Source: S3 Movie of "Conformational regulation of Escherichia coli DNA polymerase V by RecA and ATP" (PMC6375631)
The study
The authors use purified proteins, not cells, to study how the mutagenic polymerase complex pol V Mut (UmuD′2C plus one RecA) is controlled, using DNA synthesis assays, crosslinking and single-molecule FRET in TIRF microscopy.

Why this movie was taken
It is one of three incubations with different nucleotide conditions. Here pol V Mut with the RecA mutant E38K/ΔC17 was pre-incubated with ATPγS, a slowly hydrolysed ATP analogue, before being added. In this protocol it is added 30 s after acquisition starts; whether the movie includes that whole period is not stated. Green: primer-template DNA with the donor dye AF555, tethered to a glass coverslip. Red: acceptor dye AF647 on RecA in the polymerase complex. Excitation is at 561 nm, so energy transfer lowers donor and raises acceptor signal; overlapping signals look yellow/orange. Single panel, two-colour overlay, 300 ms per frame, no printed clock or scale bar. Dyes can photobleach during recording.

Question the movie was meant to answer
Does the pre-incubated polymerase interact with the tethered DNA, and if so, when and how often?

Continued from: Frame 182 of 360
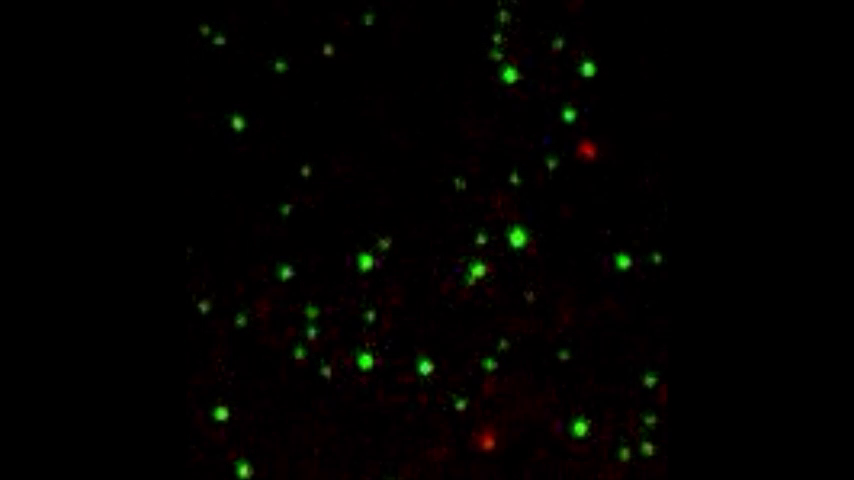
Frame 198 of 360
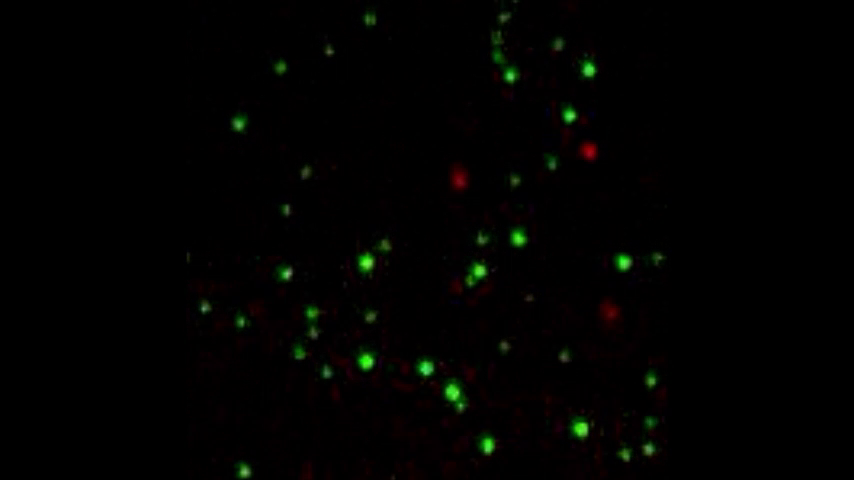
Pol V Mut shows its longest uninterrupted stay so far ending here. The lower-edge DNA remains acceptor-rich from 164 through 195, about 9.6 s, then emits brightly from AF555 at 196. Its switch back in a single exposure, to one bright donor, weakens my earlier idea of several DNAs filling at that site; one DNA with a shifting or exchanged complex fits better. The donor is still nearly three times its starting brightness, so AF647 bleaching with polymerase in place is as likely as release.

At the right, the DNA that brightened at 180 shows acceptor at 183–185, under a second, and is bright again at 186: contact, closer docking and contact again would give this. The upper-right complex holds throughout, now over 5 s. The lower of two adjacent upper-left DNAs is mixed from 184 to 187, donor-bright at 188–190 and mixed again to 195, then loses both signals, so AF555 bleaching or DNA loss hides when polymerase left. At 197–198, a dim central donor gives way to AF647 signal, probably a new docking, whereas another acceptor spot at the right has no prior visible donor and is not secure binding.

One lower donor goes dark at 182–183 and reappears nearly three times brighter at 184, probably blinking, with polymerase nearby. Several other donors disappear without acceptor gain, probably by bleaching.

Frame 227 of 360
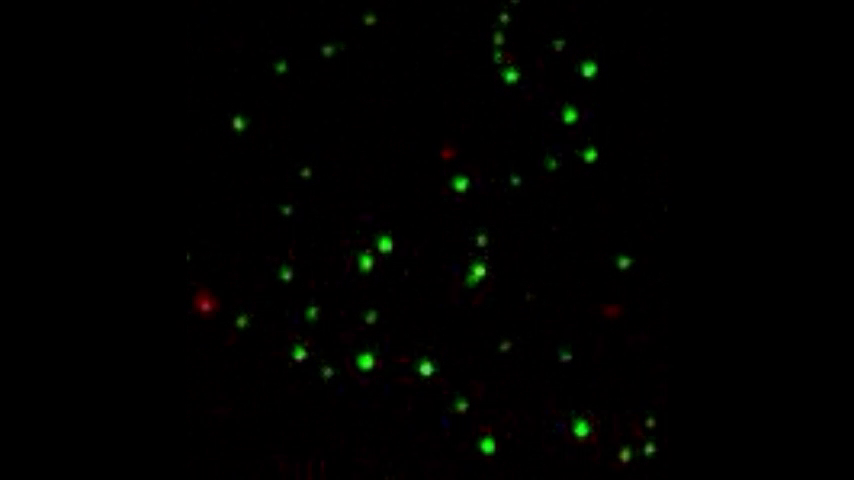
Pol V Mut keeps exchanging, but several endings here may be AF647 bleaching rather than release. The upper-right complex shows transfer until 207, with donor emission only at 202–203, about 8 s in all, and the central one ends at 212 after nearly 5 s. A lower-left DNA is occupied from 206 to 225. All three donors return brighter than before docking; the first two stay bright, while the third falls within a second to a dim level. A polymerase that remains after its AF647 bleaches would enhance AF555 this way, so these stays may be longer than they look, and the quick fall is the better candidate for release. Another DNA left of centre almost triples its AF555 signal at 210–211 without transfer and stays bright.

At the right, a bright donor swaps to AF647 signal at 205–208, is dark in both channels at 212–215, then returns dimmer, as if polymerase left an enhanced DNA; AF555 blinking could contribute.

Shorter stays occur in the upper column and near the lower edge, both over by 222. The far-left DNA is newly acceptor-bright at 227. The persistent right-hand acceptor patch never reveals a donor, so it is probably glass-bound. Several donors vanish without visible transfer, including two bright ones at 199 and 205, probably by bleaching.

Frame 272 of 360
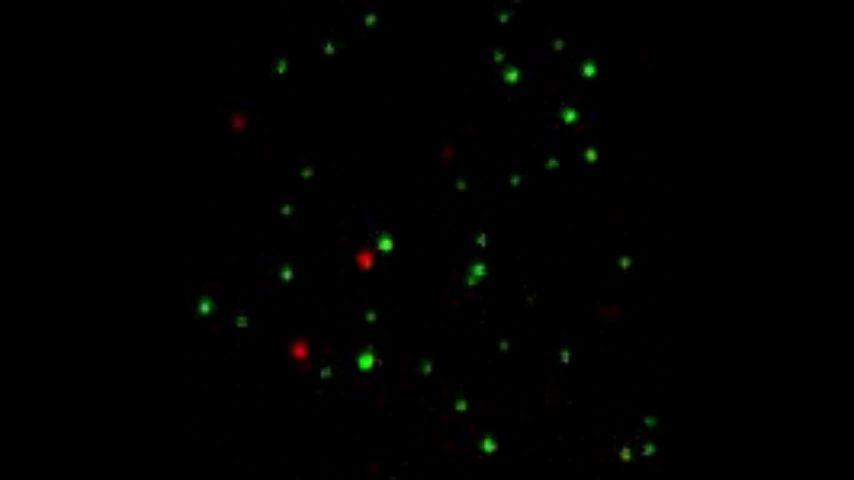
Pol V Mut still docks late in the movie, and about three DNAs are occupied now. The far-left stay ends at 239 after about 4 s, with one donor-bright frame in it. A lower-edge DNA is acceptor-bright from 232 to 240, under 3 s. The upper-right DNA switches repeatedly instead of holding one complex: transfer at 245–247, around 249, at 257–259 and from 263 to 271 alternates with bright AF555. The left-of-centre DNA swaps at 246 and remains acceptor-bright, about 8 s. The left-hand DNA shows transfer at 248–264, very bright donor at 265–269, then transfer again. Since the donor stays enhanced in these gaps, AF647 blinking or RecA shifting on a polymerase still present is at least as likely as rebinding.

Two enhanced donors fall back to near their original levels without transfer: the central DNA at 255, some 12 s after its AF647 signal ended, and a lower DNA at 240 that had been bright since its one-frame transfer at 90. Dark polymerase finally leaving fits both. A lower-left DNA that has been dim since about 229 becomes strongly acceptor-bright at 272. At the right, a donor alternates between two levels, with a short transfer at 245–247, fitting polymerase moving or exchanging.

One bright lower-right donor vanishes at 246, probably by bleaching.

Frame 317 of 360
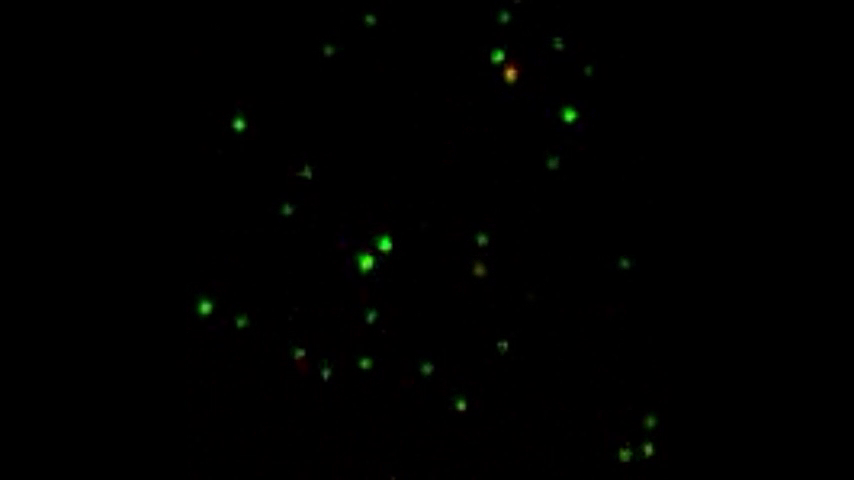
Pol V Mut still docks and leaves, with the longest unbroken transfer of the movie so far ending here. The left-hand DNA is acceptor-bright from 270 to 311, about 12.6 s, then emits strongly from AF555. The left-of-centre DNA matches that length, from 246 to 287, but shows bright donor for one frame at 288, transfer again to 295, no signal at 297–303, transfer at 305–311, and bright donor from 313. AF555 blinking best explains the dark gap and AF647 blinking the single donor frame, so the same polymerase may have stayed about 20 s, though rebinding is possible.

Other stays are short. A lower-left DNA transfers until 278, is donor-bright to 285, then dims, as if RecA's signal ended first and polymerase left about 2 s later. An upper-right DNA transfers at 286–292 and returns bright; the chain's upper end does so at 284–287. Another, lower on the right, regains AF555 at 280 and loses it at 284, probably by bleaching. In the upper column, one DNA docks at 276–278, then brightens strongly; its neighbour emits in both channels at 297–308 and again at 313–322, with donor-bright frames between, probably intermittent partial transfer.

Two bright donors drop without visible transfer, fitting dark-polymerase release or photophysics; others vanish, probably by bleaching.

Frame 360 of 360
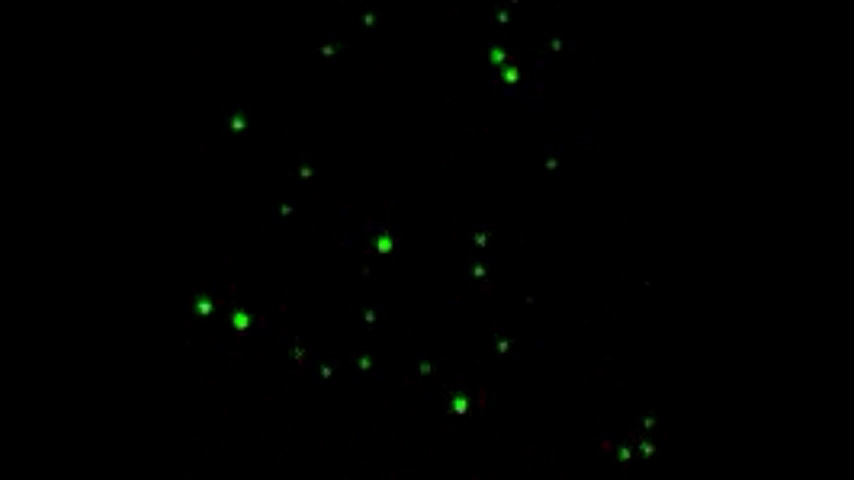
Pol V Mut keeps binding and leaving until the movie ends, though no DNA shows clear transfer in this last frame; a far-left DNA did until 359. Right of centre, one DNA gives the fullest sequence yet: its dim donor brightens at 343–347, swaps to AF647 emission at 349–356 and is dim again from 357. This fits polymerase contacting the DNA, docking close for about 2.4 s and leaving.

At lower left, another donor is replaced by AF647 signal at 327–332 and 339–347, with very bright AF555 between, and then returns to its ordinary dim level. The bright interval suggests polymerase stayed there throughout, about 6 s, and the dim ending suggests a true release. By contrast, a left-hand DNA in transfer for about 6 s until 352, and a lower one until 356, return more than twice as bright as before docking, so polymerase may remain with AF647 dark. The left-of-centre DNA enhanced since about frame 211 is still bright after 45 s. The upper-left DNA shows transfer again at 328–332 and 337–343.

The upper-column site alternates between mixed and fully donor-bright, favouring one DNA with intermittent transfer; rebinding or AF647 blinking could cause it. Two bright donors vanish by 331, probably by bleaching. Binding thus recurs for over 90 s after its first appearance.

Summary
Pol V Mut binds primer-template DNA when charged with ATP or an analogue. Here, docking brings AF647 on RecA close enough to take energy from AF555 on the DNA. For about 12 s (frames 1–39) no DNA showed clear transfer. A field slide that snapped back at frame 39 and the caption at frame 40 probably mark polymerase addition. One DNA brightened at 45 and transferred at 49–50; AF647 haze and more bursts followed, and by frame 89 several DNAs had swapped donor for acceptor emission. Polymerase then turned over on individual DNAs, with usually two or three in transfer and a brief peak of about eight at frame 149 (45 s). Unbroken transfer ran from one exposure to about 12.6 s (two DNAs, frames 246–287 and 270–311), with a median near 2 s. It continued to frame 359, though the solution haze had faded by about 240. From roughly 77 donor sites at the start, only about 25 remained, mostly through probable AF555 bleaching, so later counts underestimate binding.

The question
The pre-incubated polymerase does interact with the DNA, and the movie shows this clearly. Donor loss with acceptor gain at the same site, then donor recovery, recurs at many sites: for example 78–101, 89–112, 134–149, 164–195 and 332–352. First contact is visible about 1.5 s after probable addition and a fully reversible swap within about 8 s. About a third of the sites (26 of 77) transferred for at least two frames, in some 55 stays, often repeatedly on one DNA. In the companion movie without ATPγS, none of 92 sites did so despite a similar haze, so docking needs the nucleotide. "How often" is only partly answered: donors bleached, and AF647 blinking or bleaching can imitate release. Binding does not show DNA synthesis.

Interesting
1. Transfer may understate how long polymerase stays. AF555 becomes about 2–4 times brighter before many swaps (45–49, 136–145, 343–347) and after most of them, sometimes for tens of seconds, then falls to its free level. Such brightening occurs at 25 of 77 sites, 21 of which also transfer, but at only 1 of 92 without ATPγS. Polymerase probably touches the DNA before RecA comes close and lingers after AF647 goes dark. Confidence is moderate. Bulk work agrees: this complex stays on DNA at least 4 min with ATPγS but leaves at about 0.05 per second with ATP (PMC4001326). Lower laser power, unlabelled RecA and alternating 640 nm excitation would test it.

2. Transfer stays vary from one exposure to about 12.6 s. This could mean weak and stable binding modes, complexes differing in nucleotide state, or simply AF647 lifetime. The spread is certain, but distinct modes are a guess. Dwell-time distributions of both transfer and donor enhancement, with ATP, ATPγS and a non-hydrolysed nucleotide, would help.

3. Transfer is sometimes partial or intermittent on one DNA (chain end, 111–128; lower-edge site, mixed at 135–161 then nearly complete at 164–195; upper column, from 297). RecA may shift its position within the docked complex. Confidence is low, since exchange of polymerases, neighbouring DNAs or dye blinking could explain it. Sparser DNA, faster imaging and AF647 on other RecA positions or on UmuC would test it.

